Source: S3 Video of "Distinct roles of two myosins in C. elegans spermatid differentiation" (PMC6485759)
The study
The authors dissect spermatocytes from male worms, culture them in an optimised medium on a sealed slide, and film meiosis and spermatid differentiation live. During this process cell contents are partitioned between the spermatids and a residual body; the authors study how this is controlled.

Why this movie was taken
It is part of the basic description in the control strain, him-5 (used because it produces many males), with no drug treatment. It starts with two connected secondary spermatocytes expressing RPL-5::GFP (green), a large-subunit ribosomal protein used to label ribosomes. The three panels, unlabelled, appear to be GFP fluorescence (left), transmitted light, apparently DIC (middle), and their overlay (right); green looks more restricted in the overlay than in the left panel, so judge the signal from the left. Spinning-disk confocal, focused on the middle of the cells, one image every 20 s for 60 min; the clock is printed in each panel. Culture temperature (20 or 25 °C) is not stated for this movie. Scale bar 5 µm.

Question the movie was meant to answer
Where is the ribosome label in these cells, and does its distribution change over the hour?

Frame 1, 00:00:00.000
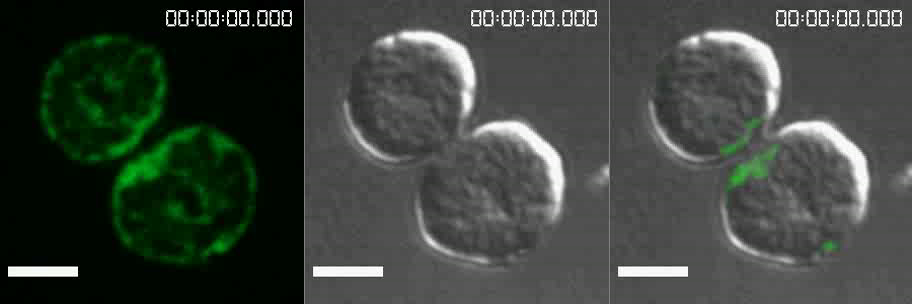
These are two sister secondary spermatocytes, the products of meiosis I, still joined where that division left them. From other work on worms, each should go through meiosis II and produce two haploid spermatids. The spermatids bud away from a shared residual body, keeping the condensed chromatin, mitochondria and fibrous body-membranous organelles (FB-MOs), which carry the major sperm protein. Ribosomes, along with ER, actin and tubulin, are left behind, so mature sperm cannot make new protein. RPL-5::GFP lets us ask when and where ribosomes separate from the cargo that is kept.

At the start, both cells are rounded and neither has budded, which fits a stage before or early in meiosis II. The ribosomes are already unevenly placed. RPL-5 forms a rim just under the cell surface, thickest on the sides where the sisters face each other and heaviest in the larger cell. A weaker, broken ring surrounds a small dark centre in each cell, probably ribosomes around the nucleus or the chromosome and spindle region. The granular cytoplasm between rim and ring is dim, perhaps because mitochondria and FB-MOs fill it and leave ribosomes little room. The thickening between the sisters may be left over from the first division; one frame cannot show whether it is the start of residual body sorting.

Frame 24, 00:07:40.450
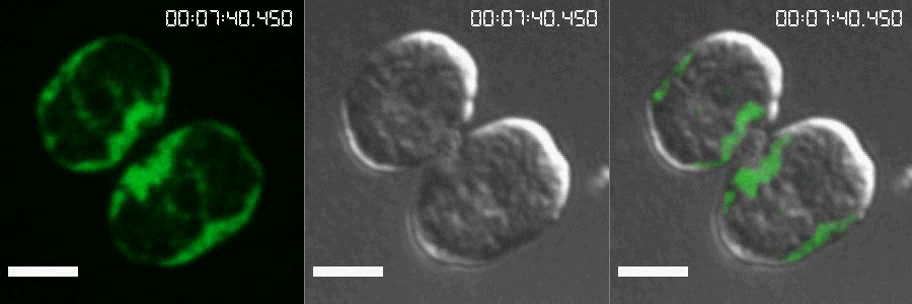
Both sisters are gathering ribosomes on two opposite flanks, before any spermatid bud is visible. The RPL-5 patches facing the sister thicken and push inward. A second band grows on the far side of the larger cell from about 2:40, with a weaker counterpart in the smaller cell. Since the facing patches grow rather than fade, they are unlikely to be mere leftovers of meiosis I.

The inner ring stays about 3 µm across until roughly 6:20, then widens and thins while both cells lengthen by about 6% parallel to their shared face and narrow slightly. This fits a meiosis II spindle elongating in anaphase, with the ribosome-rich flanks near its equator and the ribosome-poor ends at its poles. Chromosomes and spindle are unlabelled here, so that staging is inferred; in the authors' movie of another control pair, mitochondria part into two polar groups as the cells lengthen, before furrowing. Ribosomes may therefore be crowded out of the poles by organelles or moved along the cortex. A small focus change could add to the ring's widening, but less easily explains matching patches in both cells.

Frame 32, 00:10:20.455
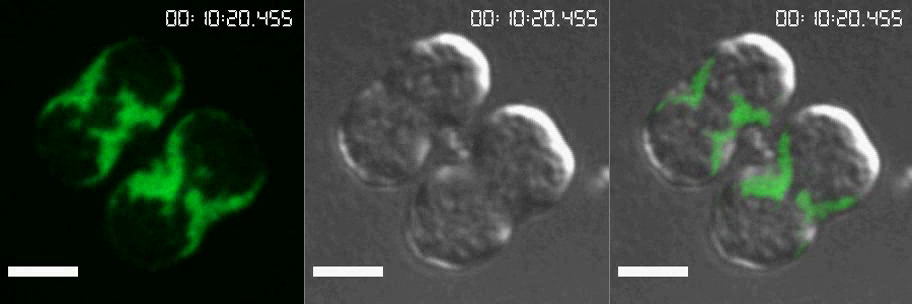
Both sisters are now cleaving in meiosis II, and their ribosomes follow the cleavage plane. The far side of the larger cell flattens and its RPL-5 band bends inward from about 8:40. Between 9:20 and 10:00 both cells quickly indent from the facing and far sides, leaving four rounded lobes, the prospective spermatids. The lobes lie along the axis in which the cells had lengthened, which supports the earlier anaphase II reading.

The inner ribosome ring breaks into fragments as furrowing begins. The flank patches then become wedges that line the furrows and nearly meet between the lobes, while the lobes' outer rims dim. Ribosomes are thus held at the division plane, where a residual body would form, rather than shared evenly through the lobes. Probably actomyosin draws in the cortex while pole-bound organelles displace ribosomes; neither is labelled. The small granular outgrowths between the sisters carry little RPL-5 in this plane, so they are not yet a ribosome-filled residual body.

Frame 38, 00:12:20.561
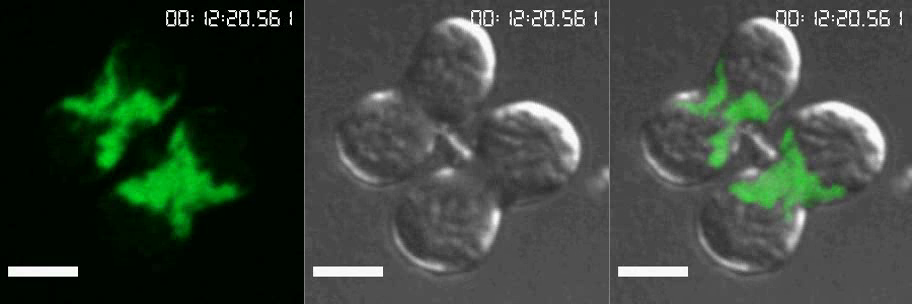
The ribosomes are being cleared from the prospective spermatids and pooled between them, so sorting is well advanced before any spermatid detaches. In the larger cell, RPL-5 from the two flanks converges through the narrow gap between the lobes and fuses between 11:40 and 12:20 into one star-shaped mass. The smaller cell lags: its patches extend toward each other, but a thin gap remains. Meanwhile the last specks inside the lobes and their outer rims fade almost to background, and the four lobes round up and move outward.

Because the ribosome mass becomes continuous instead of being cut in two, meiosis II furrowing has probably not completed a simple division here; each pool looks like a residual body beginning to form. Its arms still reach along the lobe bases, so separation is incomplete. Inward cortical flow, or displacement by pole-bound organelles, could drive this. The bright structure between the sisters becomes rod-like but stays ribosome-poor, perhaps a remnant of their connection.

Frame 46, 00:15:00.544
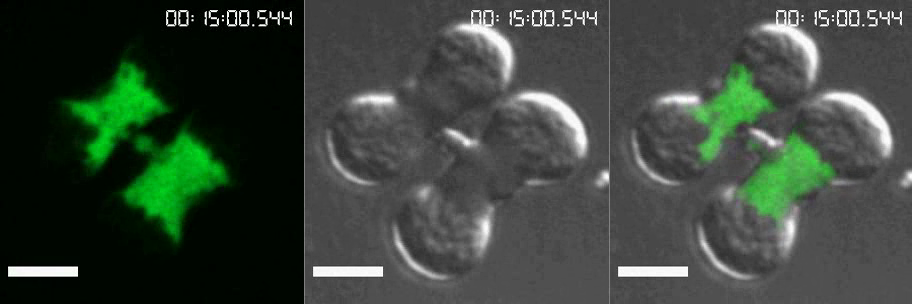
Each sister is now assembling a residual body, as its furrow gives way to a shared central compartment. In the larger cell, the ribosome mass fills out from a star into a broad block while its long arms shorten. In the smaller cell the two RPL-5 patches first touch at about 12:40–13:00, and the slit between them is mostly closed by 14:40, so its lag was one of timing and not a different outcome. The merging supports the earlier view that furrowing does not finish a simple division.

The waist does not merely go slack, judging from other control pairs. In the authors' movie of the non-muscle myosin NMY-2, myosin stays along the flanks of this "pseudo-furrow" and spreads outward as the middle widens, and they credit it with driving residual body expansion. Neither myosin nor actin is labelled here.

The granular spermatid lobes move farther apart, exposing smooth cytoplasm where RPL-5 is concentrated. This fits organelles going to the spermatids and ribosomes staying behind. The spermatids still hold a trace of RPL-5, which falls by more than half over this interval, and they still adjoin the ribosome pools, so detachment is not shown.

From 13:20 a small RPL-5 focus appears between the sisters, near the rod-like structure. It may be ribosomes entering a surviving bridge, or a bleb coming into focus; exchange between the sisters is not shown.

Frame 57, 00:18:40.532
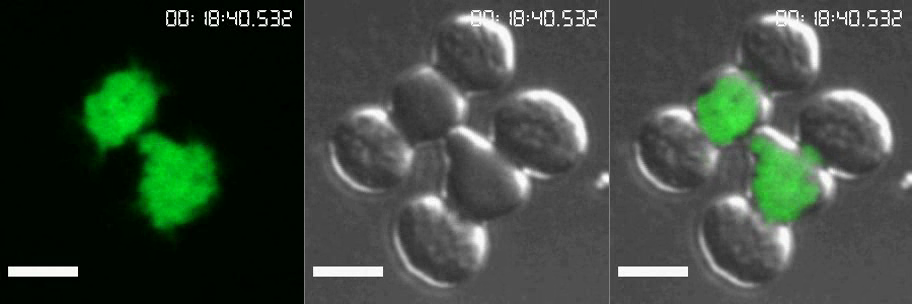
Each ribosome pool is now becoming a rounded residual body with its own outline, which suggests the spermatids are being pinched off. The larger cell leads: its RPL-5 mass loses most of its corners by about 17:20, and the smaller cell's arms are largely withdrawn by 18:40. Over the same period, smooth, dome-shaped bodies with sharp edges emerge between the granular spermatids, with narrow clefts at parts of their contacts. The spermatids stay near background for RPL-5, so rounding consolidates an already advanced separation. Membrane constriction at each junction and cortical tension could drive it; fine bridges may persist outside this plane. In other work, losing the actin motor myosin VI disrupts this segregation, but neither actin nor myosin is labelled here.

The small RPL-5 focus joins the larger residual body, which tapers toward its sister, favouring a connected protrusion over a separate bleb. A fine connection between the sisters remains possible. Small RPL-5-poor spots in the smaller residual body may be trapped organelles or vacuoles.

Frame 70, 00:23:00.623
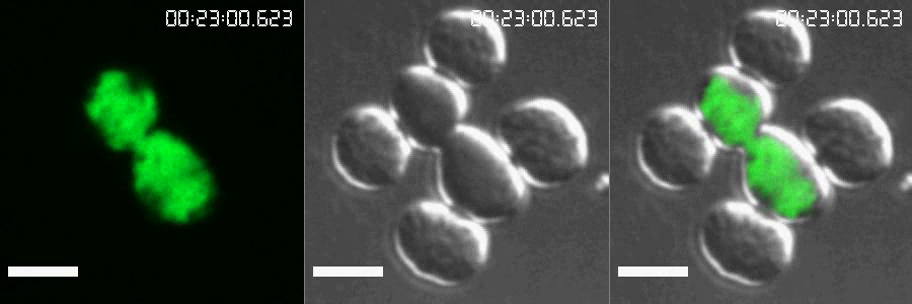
The residual bodies are changing from collecting ribosomes to reorganising internally, while RPL-5 in the spermatids has fallen to background. The remaining pointed RPL-5 extensions toward the spermatids disappear early, and the larger residual body rounds from a pear into a smooth oval by 23:00. This fits cortical tension acting once the pull at the spermatid junctions eases, although the spermatids still lie against the residual bodies, so complete separation is not shown.

The sisters' ribosome pools also meet. Until about 20:00 only a dim stretch, roughly half as bright as the bodies, lies between them; by 21:00 RPL-5 runs through a narrow neck at nearly the brightness of the bodies, and the neck broadens slightly by 23:00. This strengthens the case for a surviving bridge. In the authors' NMY-2 movie of another control pair, the contact left from meiosis I carries strong myosin, which then borders an open neck between the residual bodies. Blur across a tight contact could still exaggerate the continuity here.

Ribosomes do not fill these compartments evenly. Small RPL-5-poor spots come and go in both, and from about 21:40 wider gaps notch the edges of the ribosome mass, although the residual bodies keep smooth outlines. Vacuoles, or regions of other discarded material such as ER or cytoskeleton, are probably displacing the ribosomes; movement through the focal plane could add to this.

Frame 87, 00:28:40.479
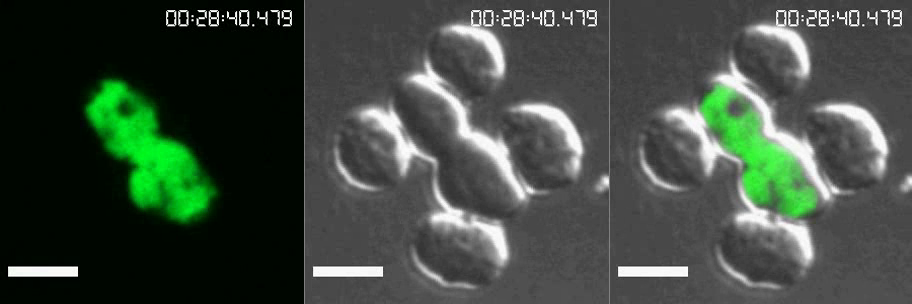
The two sister residual bodies are merging into one ribosome-filled compartment. At 23:00 sharp notches still mark their join, but RPL-5 already passes through it. The neck then widens progressively, its RPL-5 growing from about 1.7 to 2.8 µm across by 28:40, when the bodies share a waisted outline. Such gradual opening, with the pools already continuous, favours a cytoplasmic bridge surviving from incomplete meiosis I cytokinesis over new membrane fusion. In the authors' NMY-2 movie, the corresponding neck keeps a myosin-rich rim while it widens. Probably that rim yields as tension elsewhere rounds the joined bodies, but no cortex is labelled here, and continuous label alone does not prove that ribosomes are exchanged.

The internal sorting also becomes more persistent. In the smaller body, an RPL-5-poor notch at the edge becomes a round spot by about 26:00, and ribosomes surround it by 28:40. In the larger body, a cleft deepens from the side near one spermatid, splitting the pool into lobes beneath a smooth surface. Vacuoles or discarded ER or cytoskeleton may exclude ribosomes here, though transmitted light shows no clear vacuole.

The four spermatids stay near background, so the merger does not return ribosomes to them.

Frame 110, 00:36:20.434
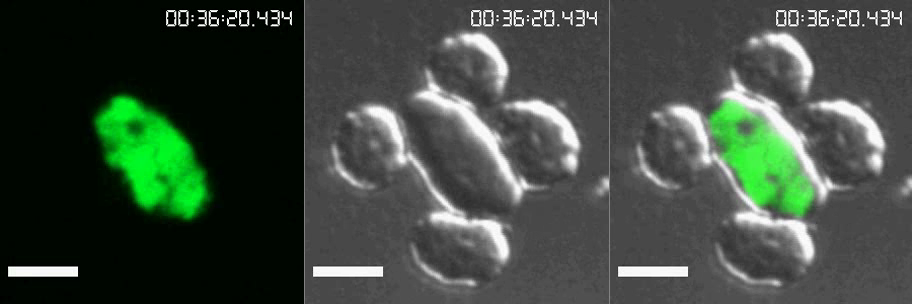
The two residual bodies have finished joining and now form a single ribosome-filled compartment. Their waist disappears unevenly: one side is almost straight by about 33:40, while the opposite notch persists longer and is mostly smoothed out by 36:20. The joined body also becomes shorter and broader, as expected if cortical or membrane tension rounds it once any rim at the junction has yielded. It remains an oval, perhaps because its cortex resists or the spermatids still hold it at their contacts.

Inside, the RPL-5-poor spot in the former smaller body opens gradually toward the edge around 31:20–33:40 but stays at its own end, so the contents are not thoroughly stirred. At 35:00 this spot abruptly looks enclosed again, and the former larger body's deep cleft appears closed across its middle, leaving a small inner spot and a shallower edge notch. The focal plane probably shifts in that single 20 s step, because the spermatids' internal detail changes at the same moment. These last two changes therefore need not be ribosome movement, and do not show whether the clefts are fixed or mobile.

After the shift, spermatids look knobbly at the surface, with a small dot, probably condensed chromatin, in at least one; the shift may have revealed rather than produced these features. They remain near background for RPL-5.

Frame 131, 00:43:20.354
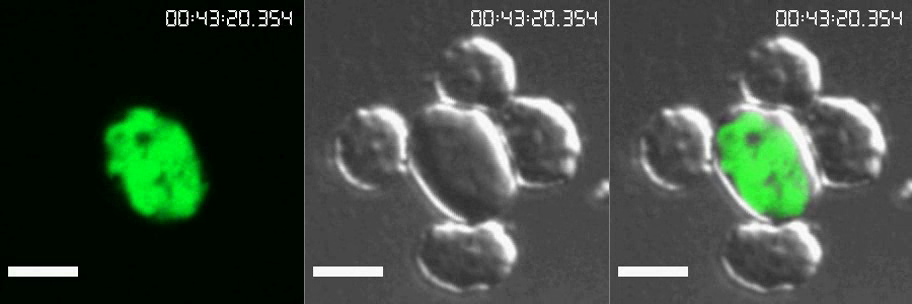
The joined residual body is relaxing slowly from a long oval toward a sphere. It shortens and broadens steadily over these seven minutes, without clearly losing area in this plane, so it is changing shape more than shrinking. Cortical or membrane tension probably drives this now that the bridge is fully open. The slow pace suggests resistance from viscous contents, the cortex or spermatid contacts. The four spermatids still abut the residual body and shift only slightly, so persistent fine tethers cannot be excluded.

Inside, the former larger body's cleft briefly reconnects to its inner RPL-5-poor spot through a faint channel around 37:20–38:40. Its edge notch then becomes shallower and is nearly smoothed out by 43:20, leaving small irregular pockets. This supports a deformable inclusion or flowing cytoplasm. The other sister's larger spot keeps its place, so mixing remains limited after the merger. The spermatids stay near background for RPL-5, showing no detectable return of ribosomes.

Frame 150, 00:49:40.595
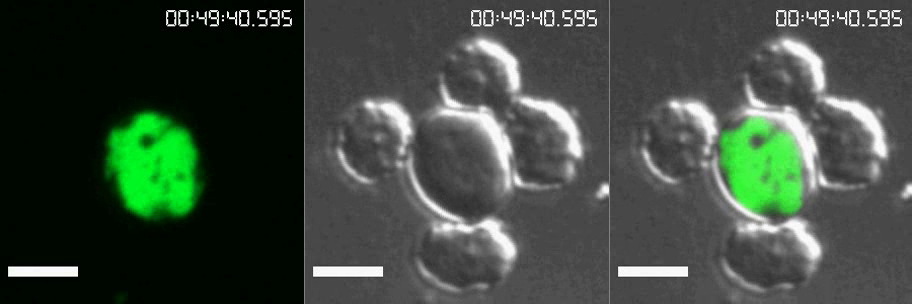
The joined residual body keeps rounding and is now only slightly longer than wide. Its tapered end, in the former larger body, draws in and blunts, most clearly after about 46:40, while the RPL-5 mass loses much of its ragged side. This continues the slow relaxation under cortical or membrane tension, and suggests the spermatid contacts resist it only weakly. The four spermatids still abut the body, the one beside its flank shifting slightly as the surface changes; whether fine tethers remain cannot be told.

Inside, the former smaller body's RPL-5-poor spot stays compact and round at its own end, as expected of a discrete inclusion such as a vacuole or an organelle cluster. The former larger body's pockets change shape and partly thin out but do not disappear, fitting softer, deformable material. The two ends thus remain distinct some 13 minutes after the waist closed.

RPL-5 stays strong in the residual body and near background in the spermatids, giving no sign of ribosome breakdown or return.

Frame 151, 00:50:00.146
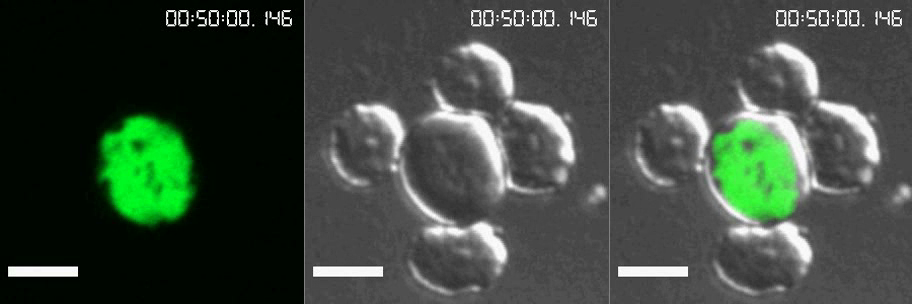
The residual body and its four spermatids show no clear biological change in these 20 s. All five bodies, along with nearby debris, shift together, and transmitted light shows slightly different internal detail. The sample or focus has therefore probably moved, and the cells are not migrating.

The former smaller body's RPL-5-poor spot looks fainter and less round, the central pockets look longer, and the edge notch at the opposite end looks shallower. A new optical slice through irregular inclusions would explain all three at once, so ribosomes need not have flowed into them. This weakens the earlier reading of that spot as a compact, round inclusion, since its shape depends partly on the plane.

RPL-5 stays concentrated in the residual body and near background in the spermatids despite the shift, so their separation does not depend on one exact plane. A small central dot, probably condensed chromatin, is now clearer in one spermatid.

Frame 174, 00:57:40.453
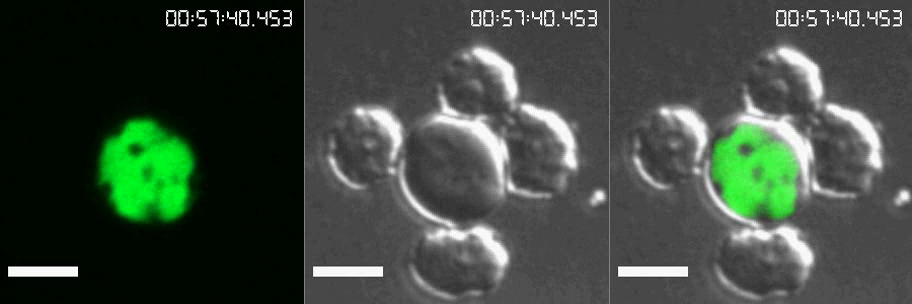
The joined residual body has almost finished relaxing into a sphere. It shortens slightly along its old long axis until it is nearly round, fitting cortical or membrane tension with little resistance left from the spermatid contacts. The four spermatids still adjoin it, so fine tethers cannot be excluded.

Inside, ribosome-poor regions persist. The former smaller body's RPL-5-poor spot becomes distinct and round again by about 52:40 and stays at its own end, which restores some support for a discrete inclusion such as a vacuole or organelle cluster. The central pockets shift from an elongated chain towards a few separate spots. At the opposite end, an edge notch reopens from about 54:00 and deepens beneath a smooth cell outline, so the ribosomes are displaced locally without the surface furrowing. Deformable organelles or flowing cytoplasm could do this; slow focus drift may contribute.

RPL-5 stays strong here and near background in the spermatids, so segregation remains stable.

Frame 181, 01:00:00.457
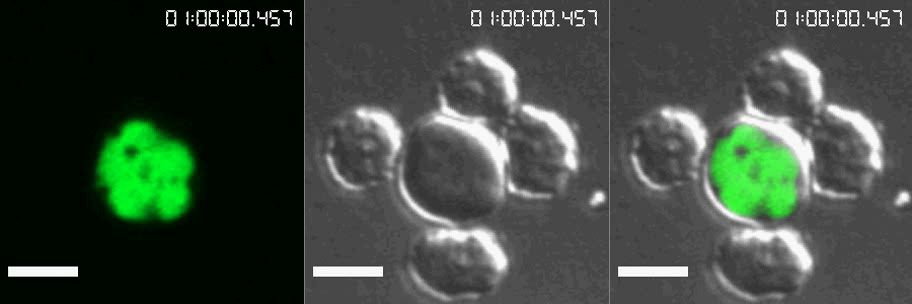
The system has settled: over these last minutes the joined residual body keeps its nearly round outline, and the four spermatids stay beside it, near background for RPL-5. The former smaller body's ribosome-poor spot and the notch at the opposite end both persist, while the central pocket becomes fainter and less sharply bounded. Ribosomes may be creeping into that pocket, or a soft inclusion may be leaving the focal plane; the change is too small to decide.

Over the hour, then, ribosomes move from a cortical rim and inner ring to the meiosis II division plane, then into residual bodies that merge. Most clearance from the spermatids is complete by about 12–13 minutes, before the residual bodies round up, and no return is visible afterwards. The label follows RPL-5 protein, so its steady brightness does not prove that ribosomes remain intact or active, and final detachment of the spermatids remains unproven.

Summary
In worm spermatogenesis, meiosis II yields haploid spermatids that keep chromatin, mitochondria and sperm-protein stores, while a residual body takes what they discard. Here two connected sister secondary spermatocytes sort their ribosomes while dividing. At 0:00, RPL-5 forms a cortical rim and a weak inner ring. By 7:40 it gathers on opposite flanks of each cell, as the cells lengthen in probable anaphase II. Both cells indent at about 9:20–10:00, and RPL-5 lines the furrows. By 12:20 the larger cell's flank pools have fused and the prospective spermatids are nearly clear; the smaller cell's pools fuse about two minutes later. The furrows thus give way to a central compartment, which rounds into a residual body by about 18:40–23:00, as the last trace of RPL-5 leaves the spermatids. The two ribosome pools join through a narrow neck by about 21:00; the neck widens until the waist is gone (36:20), and the joined body relaxes toward a sphere by 57:40. The authors' movies of other control pairs put non-muscle myosin at the furrow flanks and around the neck, and mitochondria at the poles before furrowing, so actomyosin and displacement by organelles are plausible drivers; neither is labelled here. Final spermatid detachment is not shown.

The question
The movie answers this clearly for RPL-5 in the imaged plane: its distribution changes completely. RPL-5 starts at the cortex and around the cell centre (0:00), concentrates at the division plane (7:40–10:20), and lies mainly in two pools between the spermatids by 12:20. The faint remainder in the spermatids reaches background by about 18:40–20:00. By 28:40 RPL-5 occupies the joining residual bodies, and at 49:40 and 1:00:00 a single one. Most clearance therefore precedes residual body rounding, and no return is visible. The movie answers only partly for ribosomes themselves: one large-subunit protein cannot show whether they are intact, and one plane, or the display's dark cut-off, could hide a small amount left in the spermatids. The mechanism is not tested.

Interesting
1. Ribosomes gather on the future furrow flanks before indentation (2:40–7:40). In the authors' NMY-2 movie of another control pair, myosin also marks the flanks before furrowing, so division-plane signals may position both before budding starts. The timing is fairly secure; the cause is not. Co-image RPL-5, tubulin, chromatin and myosin, then perturb the spindle or actomyosin. The authors report incomplete ribosome segregation without myosin VI (SPE-15); whether this early gathering also needs it is a direct test.

2. The sisters' residual bodies merge through a gradually widening neck (21:00–36:20). This suggests that a bridge left by incomplete meiosis I cytokinesis opens late. The merger is clear and recurs in five other control movies from the study, so it is not peculiar to this pair. In the NMY-2 movie a myosin-rich rim borders the neck throughout its widening, which makes a pre-existing bridge more likely than new membrane fusion. Photoactivating a cytoplasmic marker in one sister before the neck widens would decide, and comparison with intact males would exclude a culture effect.

3. Ribosome-poor spots and notches persist beneath a smooth residual body surface (28:40, 49:40, 1:00:00). Discarded ER, cytoskeleton or vacuoles may form separate territories. Exclusion is clear, identity is not, and probable focus shifts at 35:00 and 50:00 alter the spots' shapes. Test with organelle markers in z-stacks or correlative electron microscopy.

